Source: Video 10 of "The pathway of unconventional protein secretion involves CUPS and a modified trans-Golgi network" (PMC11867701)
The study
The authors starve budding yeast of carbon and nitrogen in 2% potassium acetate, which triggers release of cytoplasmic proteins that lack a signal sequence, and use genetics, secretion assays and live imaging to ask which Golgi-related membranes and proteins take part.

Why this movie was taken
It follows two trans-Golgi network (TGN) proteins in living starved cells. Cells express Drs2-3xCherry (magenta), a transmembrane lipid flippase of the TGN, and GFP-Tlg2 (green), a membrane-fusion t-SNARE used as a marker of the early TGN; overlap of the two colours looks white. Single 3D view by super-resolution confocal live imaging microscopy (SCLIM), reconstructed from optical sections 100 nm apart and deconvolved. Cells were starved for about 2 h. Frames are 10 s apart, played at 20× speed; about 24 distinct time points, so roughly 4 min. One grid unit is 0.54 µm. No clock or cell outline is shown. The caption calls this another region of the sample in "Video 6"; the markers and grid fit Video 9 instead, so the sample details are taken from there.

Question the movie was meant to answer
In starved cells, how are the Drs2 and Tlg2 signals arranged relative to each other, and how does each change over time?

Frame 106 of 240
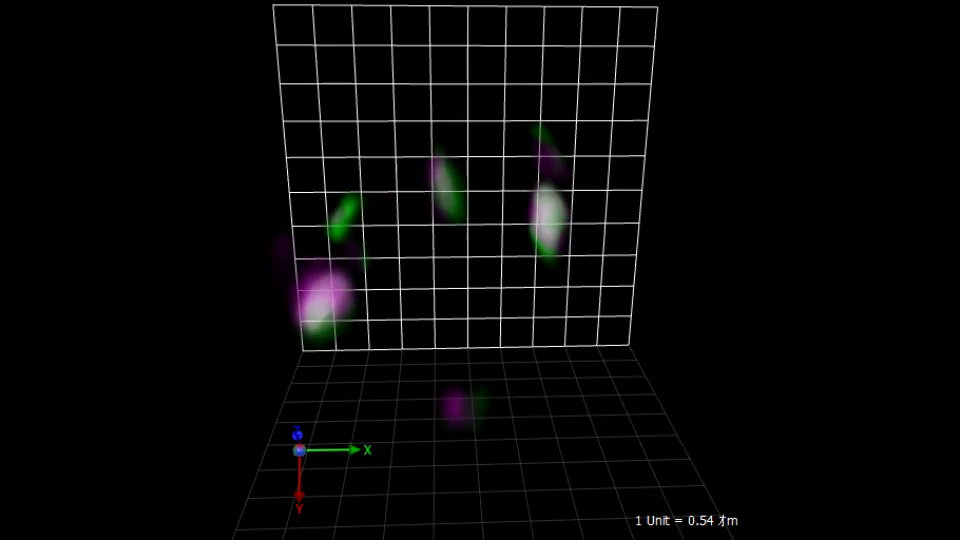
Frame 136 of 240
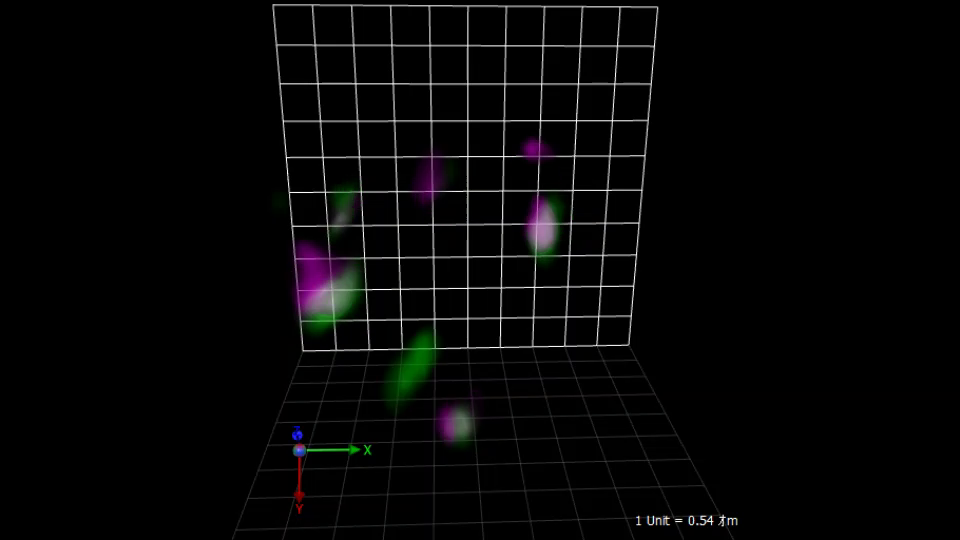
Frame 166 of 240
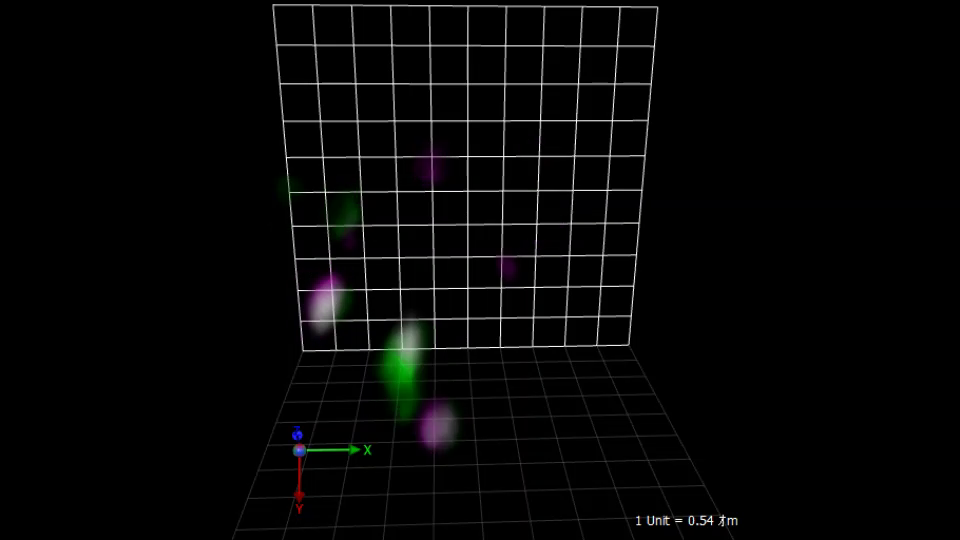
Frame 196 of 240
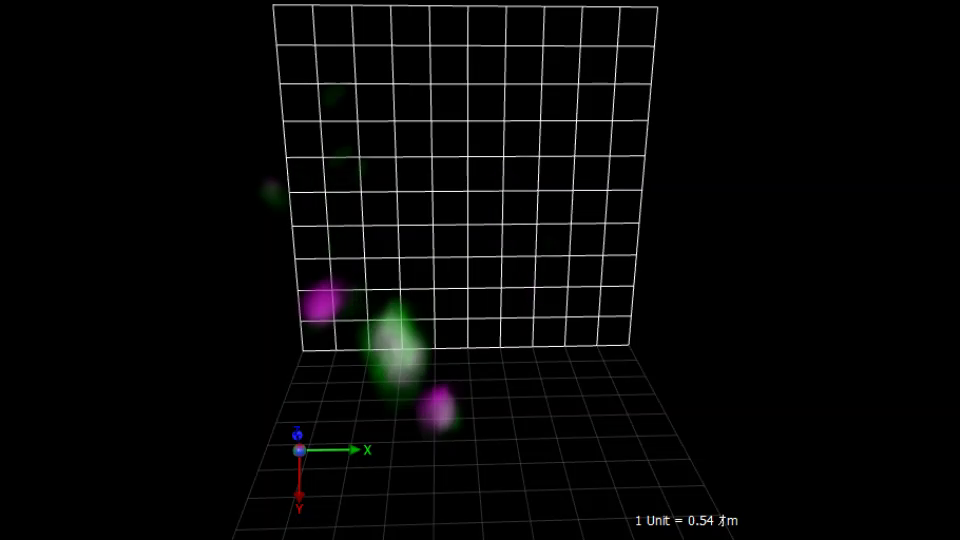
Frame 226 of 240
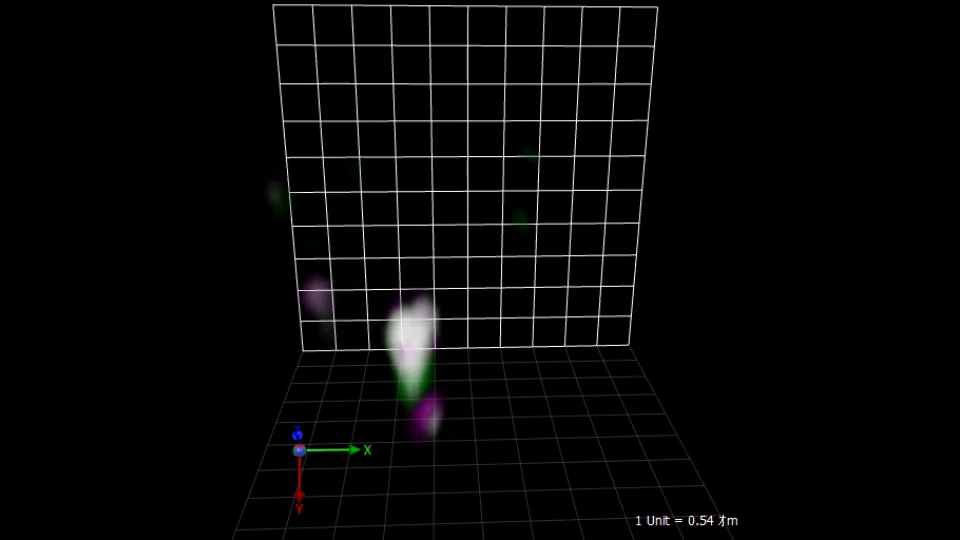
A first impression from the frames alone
A new Tlg2 body gains Drs2 from one end inward, keeps its Tlg2, and both signals grow. Seen: there is only a trace at 80 s, then an almost pure Tlg2 body about 1 µm long at 90-100 s. Drs2 is present at one end at 110 s, through most of the body at 120 s, and overlap is nearly complete and very bright at 150 s. Tlg2 does not leave. Established: simple cisternal maturation predicts that an earlier marker falls as a later one rises. Inference: in starvation the body may accumulate mixed early and late TGN membrane because exit or Tlg2 retrieval is slowed, or it may grow by fusing with mixed membranes. The end-first start of Drs2 looks more like local delivery or fusion than uniform recruitment. A compartment rotating or rising into the volume could mimic this.

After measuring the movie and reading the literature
Starved yeast Golgi body gains its next marker
In one starved yeast cell a new Golgi-related body first carries the early protein Tlg2, then takes up Drs2 within about 20 seconds while Tlg2 keeps rising until the film stops, which is the Tlg2-then-Drs2 order the authors already plot for another body.

What could not be tested comes first: the movie ends about 40 s after Drs2 arrives, so whether this body later loses Tlg2 is unknown; and with one cell per movie and one growing movie, a starvation-specific delay can be neither shown nor excluded.

A yeast TGN cisterna changes identity with time: Tlg2, which serves reception of recycled membrane, comes early, and later proteins follow. The event seen by the first reader is real, in one body. The file has 16 volumes over 150 s. The body is absent at 80 s and nearly pure Tlg2 at 90-100 s. Drs2 rises from near background to 105 and 330 at 110 and 120 s, while Tlg2 goes from about 155 to 308 and 368; both peak at the last point, 606 and 562. A fixed box agrees, and neighbours do not brighten. Overlap is not steadily rising: it dips at 130 s. The one-ended entry is a single time point, with an offset of about 0.28 µm, just above the 90th percentile, 0.258 µm, of 55 mixed objects in this view.

Automated tracking found Tlg2-first bodies that later gain Drs2 in all three movies: 4 in Video 10, 4 in Video 9 and 6 in growing Video 8. In Video 10, 2 of 4 become Drs2-dominated after 20-40 s, one track is lost, and the focal body is censored. So 40 s of shared signal is unremarkable here. Against that, one Video 9 body stays mixed for at least 100 s, and uninterrupted runs in growth reach only 20 s. Growing tracks flicker across the threshold, and one such body looks mixed for about 30 s or more, so this is a hint, not a result. Five tracks across Videos 8 and 9 revert to Tlg2-only, a warning about tracking.

How Drs2 enters is untested. No Drs2 donor was visible within about 0.85 µm just before; 0 of 4 Video 9 and 0 of 6 Video 8 tracks began with an offset of 0.2 µm or more. One Video 9 body touches a fading Drs2 body before overlap. Separate zones in one cisterna are established and could give a one-ended start without fusion.

The paper states the sequence, cites this video for it, and plots a very similar event in Fig. 6B Region 1; Fig. 6A shows joint rise and off-centre Drs2 in growth. The nearest outside work shows Tlg2 preceding Sec7. The finding is a further example of a reported event; the one-sided start alone is undescribed, and weak.

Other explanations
1) Drs2 arrives by fusion or local delivery (about 25% as the route; compatible with maturation). For: off-centre start at 110 s; Tlg2 doubles afterwards (268 to 551); two further Video 10 tracks start with 0.23-0.25 µm offsets; in Video 9 at 40-50 s one Tlg2 body touches a fading Drs2 body. Against: no Drs2 spot above background within about 50 px (0.85 µm) at 90-100 s; offset at least 0.2 µm in 0 of 4 Video 9 and 0 of 6 Video 8 tracks. Needs 1-2 s sampling in raw volumes; not available.
2) Starvation slows Tlg2 retrieval or exit (about 20%). For: the at least 100 s shared stage of one Video 9 body against uninterrupted runs of at most 20 s in growth. Against: 2 of 4 Video 10 tracks turn Drs2-dominated after 20-40 s; the focal body is censored; the growing runs are cut by threshold flicker. Only one starved and one growing control movie; no valid duration test.
3) Two bodies sliding into line, or a body entering the volume (about 5-10%). Against: Tlg2 is present without Drs2 at 2 time points, then centroids agree within 0-4 px and correlation is 0.91-0.97 at 4 later ones. A single rendered view cannot exclude it.
4) Gain, saturation or fixed colour shift (under 5%). Against: neighbours do not brighten; mean red-green shift over 64 mixed objects is about -3,-3 px, SD 5.

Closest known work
Nearest: PMC11867701 (source, opened): same markers and starvation, reports and plots the same order and joint rise; left as new is only a one-sided Drs2 start at a single time point in this body. PMC6703704 (opened): in yeast imaged by SCLIM, GFP-Tlg2 appears first and Sec7 then appears on the same compartment; Tlg2-to-clathrin change proceeds through segregated zones; no Drs2 in the passages read. PMC10361720 (opened): Sec7 appears in the vicinity of Tlg2, which then fades. PMC6504898 (opened): separate marker zones lie in one continuous maturing cisterna by live CLEM; this could give a one-ended start without fusion; other markers. Searches for starvation-slowed or fusion-driven TGN maturation gave nothing closer among titles returned; not exhaustive.

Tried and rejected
Global brightening: whole-field totals are lower late than early and neighbours do not rise. Fixed colour shift: too small. Visible donor near the focal body: none within about 50 px at 90-100 s. Automated count of Tlg2-first tracks with shared-stage durations: gives counts, but threshold flicker and track breaks make durations unreliable, so I neither claim nor exclude prolonged sharing. My earlier statement that the right body shows the whole sequence is weakened because it had Drs2 at 0-10 s and its automated track breaks at 50 s. Not possible: raw 3D volumes, more cells, finer timing.

